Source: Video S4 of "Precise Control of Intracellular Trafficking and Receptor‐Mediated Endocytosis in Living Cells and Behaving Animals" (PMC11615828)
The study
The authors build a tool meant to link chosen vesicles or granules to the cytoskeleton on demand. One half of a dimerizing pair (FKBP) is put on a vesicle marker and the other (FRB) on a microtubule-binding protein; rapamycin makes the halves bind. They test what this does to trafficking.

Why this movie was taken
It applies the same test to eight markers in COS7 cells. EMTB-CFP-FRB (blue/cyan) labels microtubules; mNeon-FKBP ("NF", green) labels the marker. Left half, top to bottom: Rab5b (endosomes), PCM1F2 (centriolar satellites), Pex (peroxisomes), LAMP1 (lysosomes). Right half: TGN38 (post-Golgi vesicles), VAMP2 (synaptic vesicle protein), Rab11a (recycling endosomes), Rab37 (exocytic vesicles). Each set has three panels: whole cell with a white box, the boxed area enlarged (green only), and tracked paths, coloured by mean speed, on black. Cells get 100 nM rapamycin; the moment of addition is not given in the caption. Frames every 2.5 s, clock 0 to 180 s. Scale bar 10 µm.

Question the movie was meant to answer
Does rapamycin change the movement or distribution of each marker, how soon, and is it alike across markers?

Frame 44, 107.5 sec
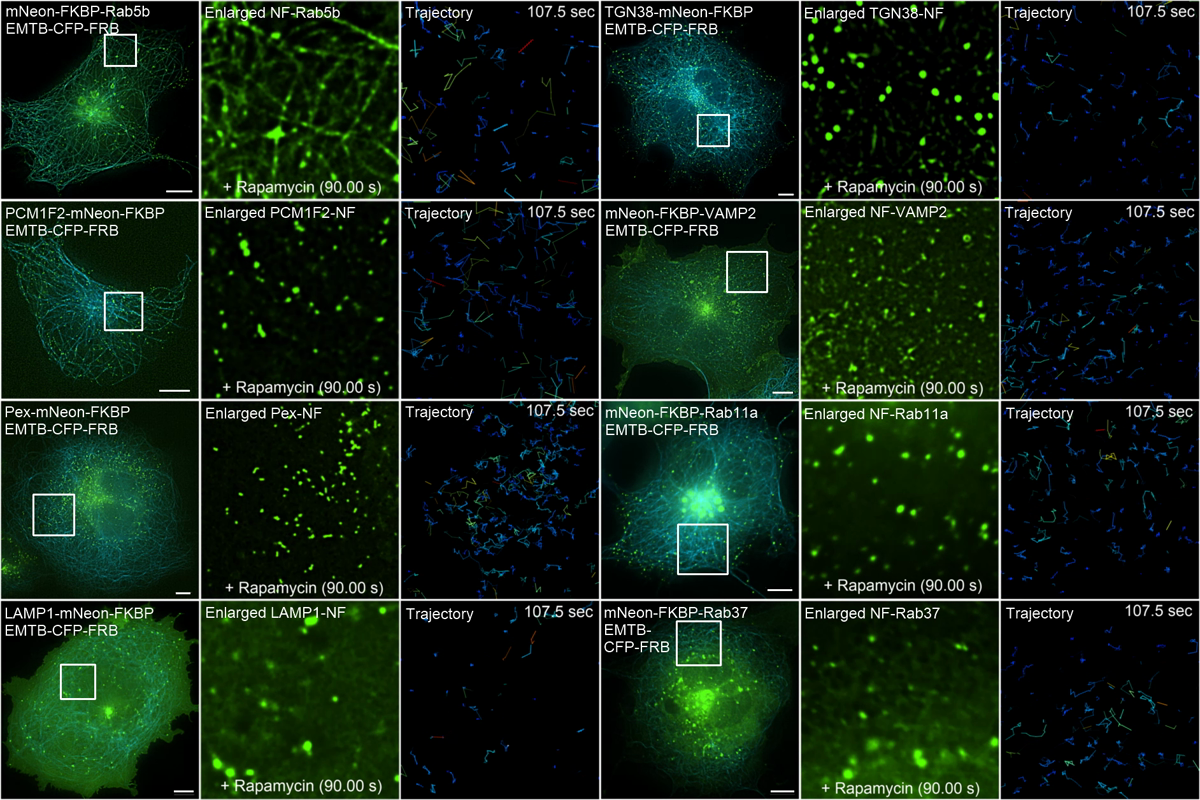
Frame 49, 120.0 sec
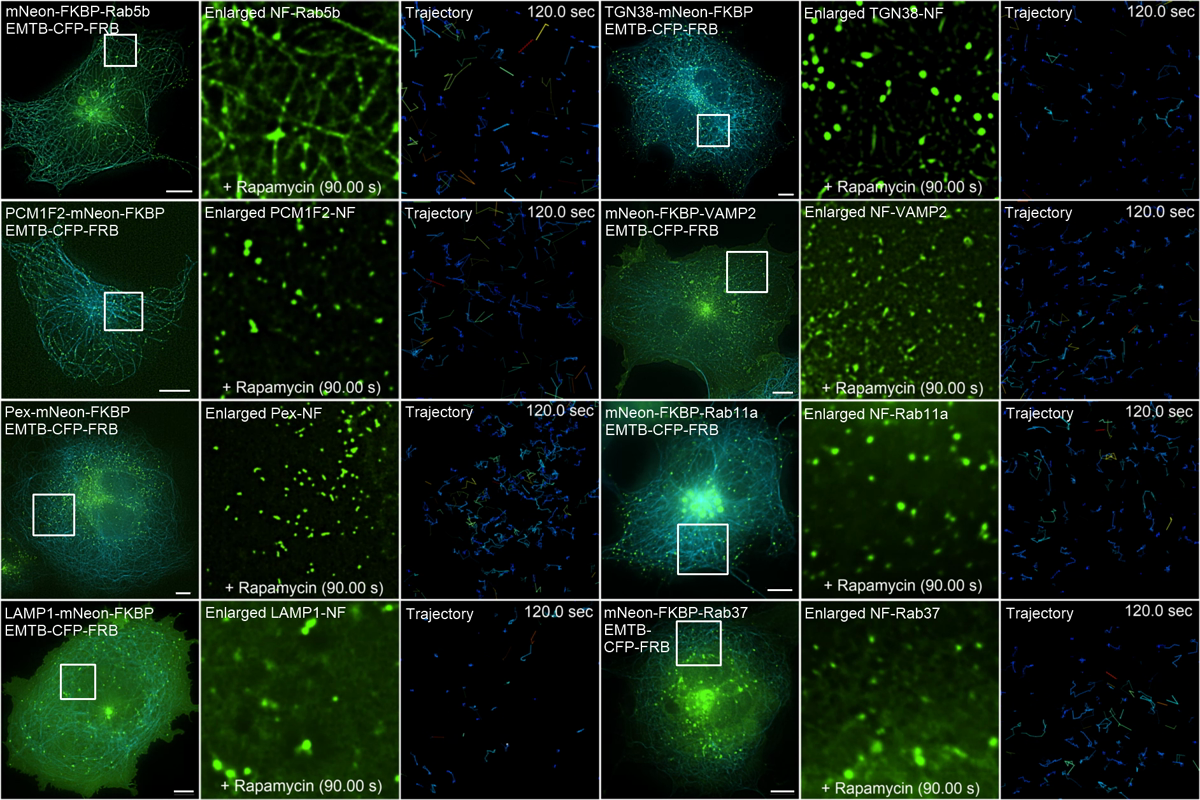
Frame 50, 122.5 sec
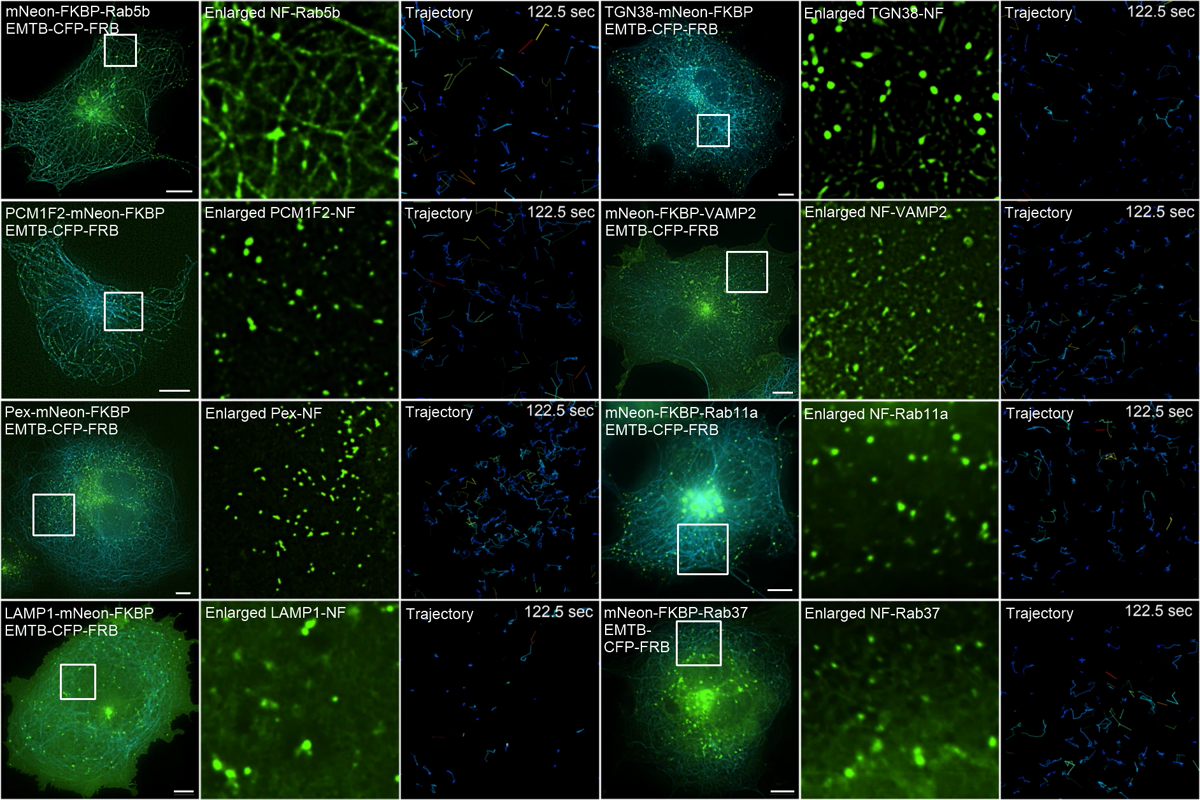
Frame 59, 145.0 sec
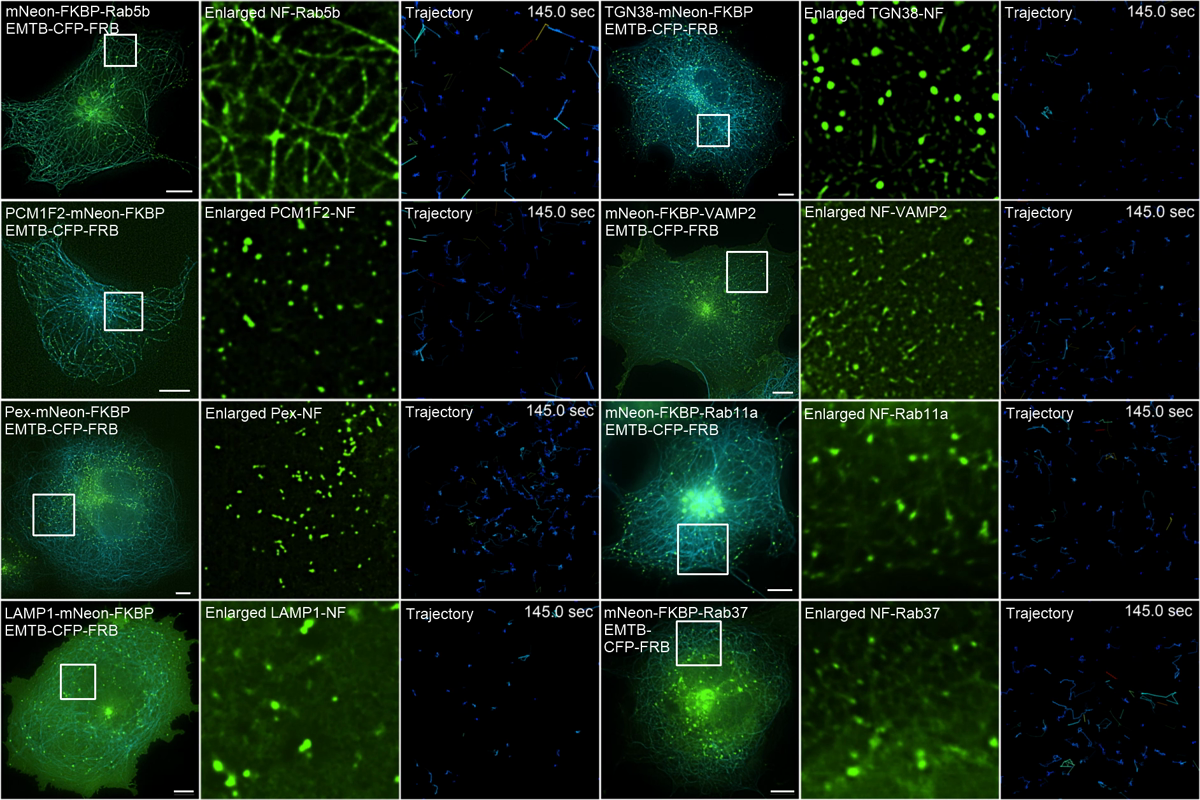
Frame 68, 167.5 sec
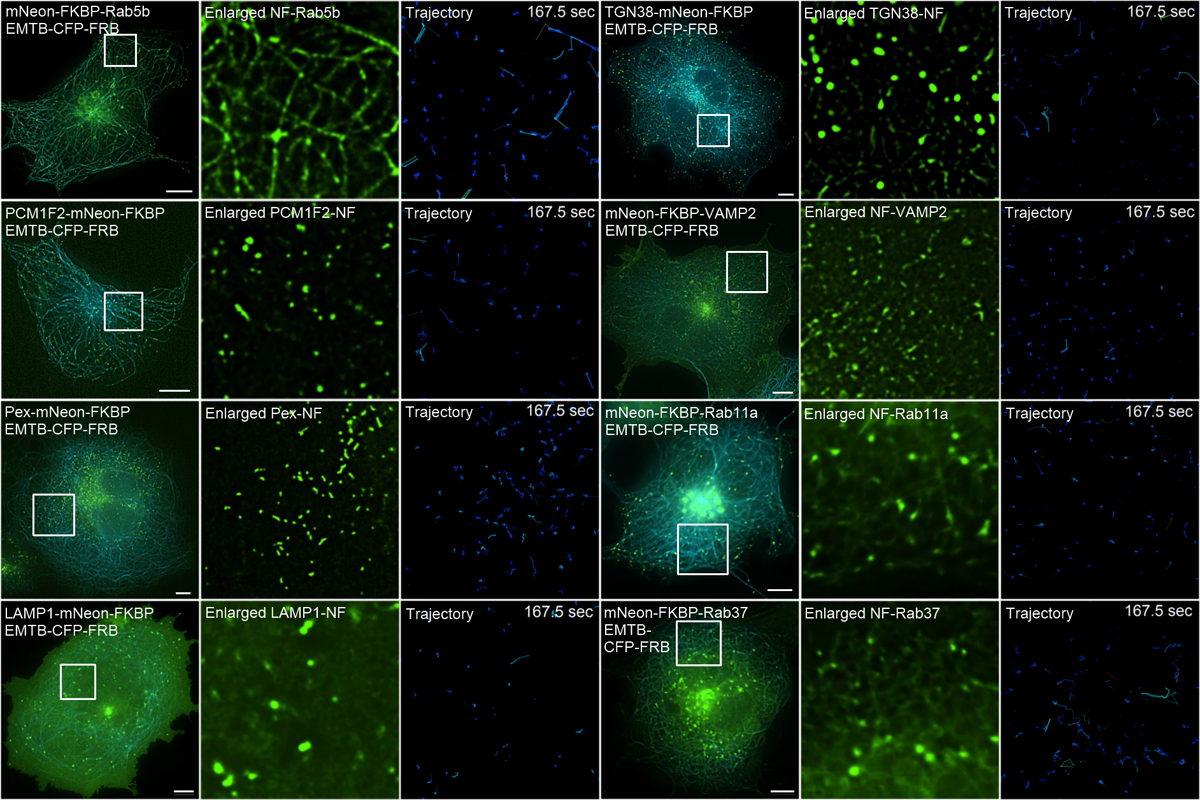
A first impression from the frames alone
The dimerizer may act as a sink that relocates Rab protein to the lattice, as well as anchoring Rab-bearing vesicles. Seen: within about 10 s the Rab5b haze is replaced by a beaded network on the EMTB pattern, and the haze between filaments keeps dimming. Rab11a puncta later lose their round outline and gain short tails as strands appear. Known: GDI extracts Rabs from membranes, so trapping the free pool could shift the balance away from membranes. Inference: some of the later signal on filaments could be Rab drawn off endosomes, and beads could be trapped tiny vesicles, dense Rab patches or real endosomes. The tool could then lower Rab function as well as stop transport, which would confound trafficking results. Drawn-out membrane tubules would also give tails.

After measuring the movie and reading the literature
Dimerizer traps the loose Rab5b pool on microtubules
Within seconds of adding the drug, the hazy Rab5b signal collects on microtubules, and in one Rab11a cell strands and elongated endosomes appear later, but the movies cannot show whether Rab protein was pulled off the endosomes.

What cannot be tested comes first. No movie carries an early-endosome membrane or cargo label, a Rab that cannot be extracted, or a drug-free Rab control, and the images are clipped and deconvolved. The cause of later changes is inferred.

The observation holds. Before rapamycin, Rab5b is endosomes on a haze. By frame 40, 7.5 s after the label, a network is nearly complete, and its match to EMTB goes from 0.23 to about 0.69, controls at most 0.15. Haze falls from 24 to 10, beyond the 18% fade. The network appears in 3 of 3 Rab5b cells. Soluble mNeon-FKBP, with no Rab, does the same. So the first half of the reader's idea, a sink for a loose pool, is well supported; whether that pool is free Rab or tiny vesicles is not resolved. Red Rab7a or LAMP1 does not join the network.

Rab11a, one cell, is slower. Strands match EMTB only late (0.16 to 0.47). Of 15 matched puncta, 8 elongate and none becomes rounder over 60 s. Elongation is not a Rab signature: TGN38 gives 7 of 20, peroxisomes 5 of 12, satellites 3 of 7, with a few rounder in each. S19 endosomes stretch and bead, with faint Rab7a in part of one tail, but some were irregular beforehand. Spreading of membrane is plausible, not shown.

Was Rab drawn off endosomes? Within 90 s a major loss is not seen for Rab5b: median spot change is -8% while the panel fades 15%, and 0.94 and 1.07 in S19 and S20. But several results lean the other way: 12 of 17 Rab11a spots dim, three by about 30-46%; three of 16 S19 spots lose over 20%; S19 and S20 networks keep growing for 30-50 s. Rab11a puncta loss covers at most 30% of its strand gain. Over longer times the question is open: Figure S17 rapamycin cells show Rab5b and Rab11a mostly on filaments with few puncta, while transferrin stays punctate, one pictured cell each.

A brief focus dip at addition cannot explain a network lasting 75 s.

The paper pictures filamentous Rab in S17 and attributes the cargo defects to immobilization; I found no discussion of relocation in the passages read. Rerouting of FKBP-Rabs to mitochondria is known. This is a new case of a known kind, and a caution: in Rab-tagged versions the tool concentrates the loose pool on microtubules. Loss of Rab function was not tested. The cell labelled Rab11a resembles that labelled Rab11b in Fig. S4.

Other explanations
A) Rab extracted from endosomes (first reader): about 20% as a major source within 90 s; cannot tell over tens of minutes. For: Rab11a spots 12 of 17 fell, 3 by about 30-46%; S19 10 of 16 fell, 3 by more than 20%; S19 off-core signal keeps rising, 7.27 to 8.60, as green core falls 20% (f45-73); Figure S17 rapamycin cells show Rab5b and Rab11a largely filamentous with few puncta while transferrin stays punctate (one pictured cell each, merged with EMTB, after a longer treatment). Against: Rab5b median spot change is -8% (n=16) with panel fade 15%; medians 0.94 (S19, n=16) and 1.07 (S20, n=23, none down more than 20%); S19 red Rab7a core falls 15% too; Rab11a puncta loss covers at most 30% of strand gain. Clipping hides losses; apertures admit moving objects and strands, which hides losses too.
B) Captured sub-resolution vesicles: about 35% as a substantial part of Rab11a strands; FKBP-Rab11a carries TPD54 vesicles.
C) Focus or deconvolution alone: under 10%; EMTB sharpness recovers but deconvolution makes gap and bead levels non-quantitative.
D) CFP bleed-through: under 5%, as strands were absent with EMTB present. FRET may add to rising totals; untested here.
E) Bleaching: part of the haze loss only.

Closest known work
PMC7039206 (opened), nearest: GFP-FKBP-Rab11a, Rab25 and Rab7a rerouted to mitochondria; Rab11a carries TPD54 nanovesicles, and hazy marker can be tiny vesicles. Same: ectopic FRB trap moves FKBP-Rab. Differs: mitochondria, not microtubules; no test of endosome elongation in passages read.
PMC11615828 (source, opened): soluble FKBP trapping on MTs reported; Rab on filaments pictured in Fig. S17, not discussed in passages read.
PMC2845799 (abstract only): FKBP-AP complexes rerouted in seconds and inactivated.
PMC6548291 (abstract only): GDI releases Rab5-GDP from membrane; background for the idea.
PMC12188314 (abstract only): inducible Rab27 inhibitor; different design.
Left as new: the timing and EMTB match of Rab5b haze capture in this tool (3 cells), and counted late Rab11a elongation (1 cell). No tethering-driven tubulation match found in one search.

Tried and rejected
Fixed late filament mask for Rab5b: still rising because filaments move into it; per-frame ridges plateau. First box registrations failed, redone (27). Rab5b object masses doubled because strands counted as objects (16). Spot values normalised to f43-45 (Rab11a median 1.11) include still-moving spots; replaced by f47 to f73 counts, which are less favourable to my first draft. Whole-panel mass balance: totals rise on addition in Rab5b, S19 and S20. A check failed.

